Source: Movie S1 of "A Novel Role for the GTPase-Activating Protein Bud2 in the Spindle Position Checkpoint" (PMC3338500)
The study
The authors work on budding yeast (Saccharomyces cerevisiae) and the spindle position checkpoint, which links mitotic exit to the position of the spindle relative to the mother-bud neck. They test candidate genes, including BUD2, which encodes a GTPase-activating protein known from bud-site selection. Cells lacking dynein or dynactin function (such as arp1Δ) are used because some of them fail to move the spindle into the neck.

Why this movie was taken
It is an example from the single-cell checkpoint assay, in a bud2 mutant. The background is probably arp1Δ bud2Δ, but the caption says only bud2 mutant. GFP-tubulin (GFP-Tub1), shown in greyscale, labels both spindle and cytoplasmic microtubules. In the assay, living cells from asynchronous cultures were imaged at 30°C by time-lapse fluorescence microscopy, starting from cells with a long, late-anaphase spindle in the mother. There is a single panel of 15 frames. The frame interval, scale and total duration are not stated for this movie, and no clock is visible in the frames supplied.

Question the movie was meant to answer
How do the spindle and the cytoplasmic microtubules behave over time in this mutant, and where do they lie relative to the mother-bud neck?

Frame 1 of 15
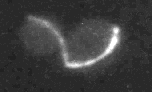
This budding yeast cell has elongated its anaphase spindle entirely inside the mother, the error that the spindle position checkpoint exists to catch. GFP-Tub1 labels the spindle, a bundle of nuclear microtubules between two spindle pole bodies, and the thinner cytoplasmic microtubules that grow from those poles toward the cortex. Normally dynein, with dynactin, pulls on cytoplasmic microtubules to draw the spindle through the neck. If that fails, known work shows that the Bub2–Bfa1 GAP restrains the GTPase Tem1, keeping the mitotic exit network off. The spindle should then stay intact until one pole enters the bud; disassembly or cytokinesis before that would mean the checkpoint failed. The assay asks whether cells lacking Bud2 can hold this arrest.

Here the bright spindle bows along the cortex of the larger compartment, presumably the mother, as expected of a bundle about 1.2 mother diameters long confined in a round cell. At the sharp bend, probably the neck-proximal pole, the signal drops to a dimmer fibre with fewer microtubules. This fibre is probably cytoplasmic; it passes through the neck and curves along the far side of the bud. So a microtubule occupies the neck although the spindle does not. Some studies link that contact to checkpoint maintenance, although in later work cutting such microtubules usually did not trigger exit (PMC4887205). One frame cannot show whether it pulls or holds.

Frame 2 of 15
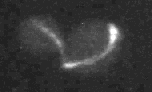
The spindle is still held in the mother, and nothing yet shows mitotic exit. The neck-proximal pole has barely moved, so the microtubule reaching into the bud has not drawn it through, consistent with weak pulling if dynein–dynactin is defective.

Within the spindle, GFP-Tub1 is now concentrated toward the two poles, joined by a thinner but continuous middle. This could mean that short microtubules have shrunk toward the poles, leaving a few long interpolar ones overlapping at the midzone. That stretch could also have left the focal plane, so I would not call it disassembly unless the middle breaks and both halves retract.

The bud microtubule is fainter at its far tip, perhaps through plus-end shrinkage. It has also dimmed beside the pole, where simple plus-end loss would not begin; tilt out of focus or partial detachment could explain that. A faint trace still crosses the presumed neck, so contact there probably persists.

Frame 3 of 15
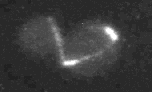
The spindle is still held in the mother and its middle has thinned further, so disassembly with both poles there is possible but not shown. GFP-Tub1 is concentrated in a compact bar at each pole. The thin bundle from the neck-proximal bar turns dim and diffuse before the distal one, yet can still just be followed to it. Interpolar microtubules losing overlap and shortening toward their poles could thin the middle in this way. However, the distal bar has also swung along the cortex, so the bundle could have tilted out of focus; a lasting gap with shrinking halves would be stronger evidence of mitotic exit.

The bud microtubule has swept to the mother-facing side of the bud and straightened, pivoting near the neck. Its visible length from the pole has fallen from a little over one mother diameter at the start to about four-fifths of one, which suggests plus-end shrinkage, though tilt could add to it. It again runs unbroken to the pole, so the detachment I raised earlier looks unlikely. Its sweep has not drawn the pole inward, suggesting cortical contact without productive pulling. A faint fibre from the distal pole along the mother cortex is probably another cytoplasmic microtubule.

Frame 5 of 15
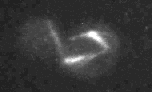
The spindle is still intact, so this cell has not exited mitosis and the checkpoint appears to be holding so far. The thin interpolar bundle stayed faintly traceable and has now brightened: it runs from the neck-proximal pole to the far mother cortex, bends sharply there and joins the distal half. Its recovery favours a stretch of spindle tilted out of focus over early disassembly.

The distal half first curled against the far cortex, then swung so that its pole now lies farther back toward the bud side of the mother. A spindle longer than the mother is wide must bend to fit. Its visible contour is about 1.1 mother diameters, no longer than at the start, so fresh elongation is not seen to drive the fold, although tilt would shorten the measured length. Cortical forces on cytoplasmic microtubules could also swing the pole. A cytoplasmic microtubule now extends clearly from that pole toward the bud side, but its visible tip ends in the mother.

The other pole stays near the neck, and its fainter microtubule still reaches into the bud, so neck occupancy persists without productive pulling.

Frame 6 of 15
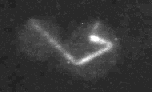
The spindle remains intact and wholly in the mother, so the checkpoint still appears to be holding. GFP-Tub1 now runs continuously between the poles around the bend at the far cortex, strengthening the case that the earlier faint middle was a focus effect.

The microtubule in the bud has swung back toward the far side of the bud. It looks about half again as long, suggesting plus-end growth, although part of it may previously have been tilted out of focus. It still crosses the neck. If the bend marks the spindle pole, that pole has moved deeper into the mother, the opposite of productive pulling. A microtubule growing against the bud cortex could push it back, but nuclear rotation or spindle recoil could do the same.

The distal pole's cytoplasmic microtubule no longer points toward the bud; a fibre there now points to the mother's side cortex, through pivoting or replacement. Only the neck-proximal pole visibly maintains contact through the neck.

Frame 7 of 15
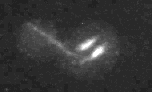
The spindle now appears to be coming apart with both poles still in the mother, the strongest sign so far that the checkpoint is failing. The continuous bundle around the far cortex is gone, leaving two short, bright GFP-Tub1 bars side by side without a visible bridge. Spindle breakage as the midzone lets go, with each half shortening toward its pole, would produce this. The spindle's middle has dimmed and brightened before, though, and a folded spindle tilted out of focus could look similar, so the bars must stay separate and shrink to confirm exit.

The neck-proximal bar lies deeper in the mother, and only a dim fibre marks the former bend. That pole has probably recoiled from the neck, or the bend was never the pole. The thinner bud microtubule still crosses the neck but fades before clearly joining this fibre. Thus the neck remains occupied, though its link to a pole is uncertain. No cytokinesis is visible.

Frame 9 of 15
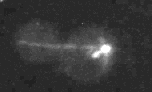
The spindle has probably disassembled with both poles in the mother, so this cell appears to have escaped the checkpoint. The two GFP-Tub1 bars stayed unbridged and shortened as they moved together toward the far side of the mother, as expected if the midzone released and each half depolymerised toward its pole. They now touch as a round bright focus and a smaller bar. An end-on or folded spindle could also look compact and bright, so recovery of a long bundle would overturn this reading.

Cytoplasmic microtubules persist. Mid-interval, a fibre from one pole reached the neck and crossed the bud microtubule there; now a single track runs from the far bud cortex through the neck almost to the poles, with a faint gap inside the mother. Other fibres fan out around the bright focus. If exit has occurred, it happened with the neck still occupied, suggesting that neck contact alone did not sustain arrest in this mutant. Cytokinesis is not visible.

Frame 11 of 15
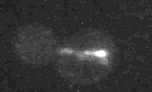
The spindle has not re-formed as a long bundle, which strengthens the case that this cell exited mitosis with both poles in the mother. GFP-Tub1 stays concentrated at one focus against the far mother cortex. The smaller bar beside it has dimmed to a diffuse patch, so that half-spindle has probably shortened further or left focus; the two poles can no longer be separated with confidence.

The cytoplasmic array has withdrawn from the bud. Its long microtubule first faded there while a fibre from the focus still reached the neck. Now no clear microtubule remains in the bud, and the fibre ends at or just inside the mother side of the neck, in a brighter stretch that may be overlapping microtubules. Plus-end shrinkage could explain this, as could severing at cytokinesis, though no septum is visible.

This retreat followed the apparent spindle breakdown, so losing the bud microtubule is unlikely to have triggered exit.

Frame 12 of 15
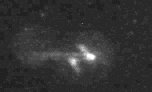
The two poles are now clearly separate, both still in the mother, and no GFP-Tub1 bridge joins them. This fits two half-spindles left after exit, each with a compact bright focus and a short tapering tail; they lie only about a third of a mother diameter apart. The brighter body has moved inward from the far cortex, while the other lies closer to the neck. The second body may be the small bar refocused, or the brighter stretch near the neck that I took for overlapping microtubules. Cytoplasmic microtubules probably move the detached poles independently. A long spindle arching out of focus could still show only its two ends, so exit remains likely rather than proven.

A faint, blurred fibre again runs from the bud through the neck into the mother. The absence of a bud microtubule was therefore brief: the microtubule either regrew or returned to focus. It also argues against completed cytokinesis, since the neck appears open. Which pole anchors it is unclear, and neither has been drawn into the bud.

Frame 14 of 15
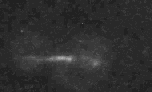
The cell still has no long spindle, and its microtubules are now arranged as cytoplasmic arrays, as expected after mitotic exit in the mother. The deeper pole first formed a small aster, with short fibres radiating from a bright focus. The focus then fell to about a third of its signal, while the diffuse tubulin signal fell only by about a fifth and the fibre at the neck kept most of its peak brightness. Bleaching alone would not do that; the pole has drifted out of focus or lost microtubules.

The body nearer the neck is no longer distinct. In its place is a strong GFP-Tub1 fibre that starts bluntly inside the mother, about a third of a mother diameter from the neck, and crosses the neck, thinning toward the far bud. That pole probably now anchors a cytoplasmic bundle into the bud, though no bright focus marks its end. The fibre swung and straightened while its blunt end kept the same distance from the neck, so no pulling of that end is seen. A half-spindle lying within the fibre cannot be excluded, but pole entry is not shown.

Only very faint signal lies between this fibre and the deeper pole. The unbroken crossing at the neck gives no sign of completed cytokinesis, so exit still rests on spindle breakdown alone.

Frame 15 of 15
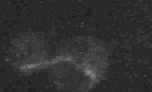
The cell ends the movie without a re-formed long spindle in the mother, so mitotic exit with both poles there remains the likeliest outcome. The deeper pole remains dim, still only about a third as strong as when it formed the aster. It appears as a short, slanted GFP-Tub1 bar off the mother–bud axis, pointing toward the side cortex. Since its signal has hardly recovered, loss of microtubules is as plausible as focal drift. A half-spindle or bundled cytoplasmic microtubules could form this bar.

The fibre through the neck has pivoted, its bud portion swinging toward the side of the bud while its blunt end stays in place inside the mother, so again nothing suggests that the end is being pulled in. Tubulin signal roughly halved near the blunt end and rose toward the far bud, perhaps through bundling along the cortex or tilt into focus; pole entry is possible but unproven.

Faint signal lies in the gap between fibre and bar, so a dim link cannot be excluded. The neck is still occupied and cytokinesis is not visible. If exit occurred, losing neck contact probably was not the cause, pointing to a defect in checkpoint signalling.

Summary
When a budding yeast spindle elongates inside the mother, the spindle position checkpoint normally restrains the mitotic exit network until a pole enters the bud. Here GFP-Tub1 shows a long anaphase spindle confined to the mother, while a cytoplasmic microtubule, probably from the neck-proximal pole, crosses the neck into the bud (frame 1). That microtubule pivots, shortens by about a third by frame 5 and lengthens again without drawing a pole through, consistent with defective dynein–dynactin pulling. The spindle's middle dimmed in frames 3–4 but stayed traceable, and it was plainly continuous and folded against the far cortex in frames 5–6, so it was still intact. By frame 7 it had become two separate bars, which moved together and shortened by frame 9. No long spindle returned: two separate poles lie in the mother in frame 12. The cell has therefore probably exited mitosis there. A fibre spans the neck again in frames 12–15, and cytokinesis is never visible. The frame interval is unknown, so durations cannot be given.

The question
The movie answers this partly. Location is clearest: the spindle lies in the mother in frames 1–6, and no pole visibly enters the bud afterwards, although the fibre in frames 14–15 leaves late entry open. Cytoplasmic microtubules occupy the neck through most of the movie, including around spindle breakdown (frames 7–9); only near frame 11 was the bud apparently empty, through retraction or loss of focus. In dynein- and Kar9-deficient cells that broke down their spindle in the mother, neck contact was lost about 2–8 min beforehand (PMC4887205); here apparent breakdown comes first, so loss of contact is an unlikely trigger. Checkpoint failure is probable rather than proven, because focus effects can mimic breakage and neither cytokinesis nor a mitotic exit marker is seen. One cell, without a BUD2 control, cannot assign the cause to Bud2.

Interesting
First, the intact spindle folds sharply at the far cortex (frames 5–6) shortly before it separates. Its visible contour does not lengthen beforehand (about 1.2 mother diameters at first, just over 1 in frame 6), so elongation is not seen to drive the fold. Bending in a confined mother might still strain the midzone and help break it. I am confident of the bend, but unsure of its role. Z-stacks with a midzone marker such as Ase1, compared with cells in which exit is blocked, would test this.

Second, between frames 5 and 7 the bud microtubule appears to lengthen by about half toward the far bud cortex as the neck-proximal bar moves deeper into the mother. Growth may push the pole away, though spindle recoil is equally plausible. Confidence is low. Tracking a pole marker with a plus-end marker such as Bim1, then laser-cutting the microtubule, would distinguish them.

Third, after apparent breakdown, a strong fibre crosses the neck but ends bluntly inside the mother, with no bright pole (frames 13–15). That end stays about a third of a mother diameter from the neck while the bud portion pivots, so it behaves as if anchored rather than pulled. It could be a pole-anchored bundle or a detached microtubule. Confidence is moderate for the blunt end, low for its origin. Imaging Spc42 and the septin ring would locate pole and neck.

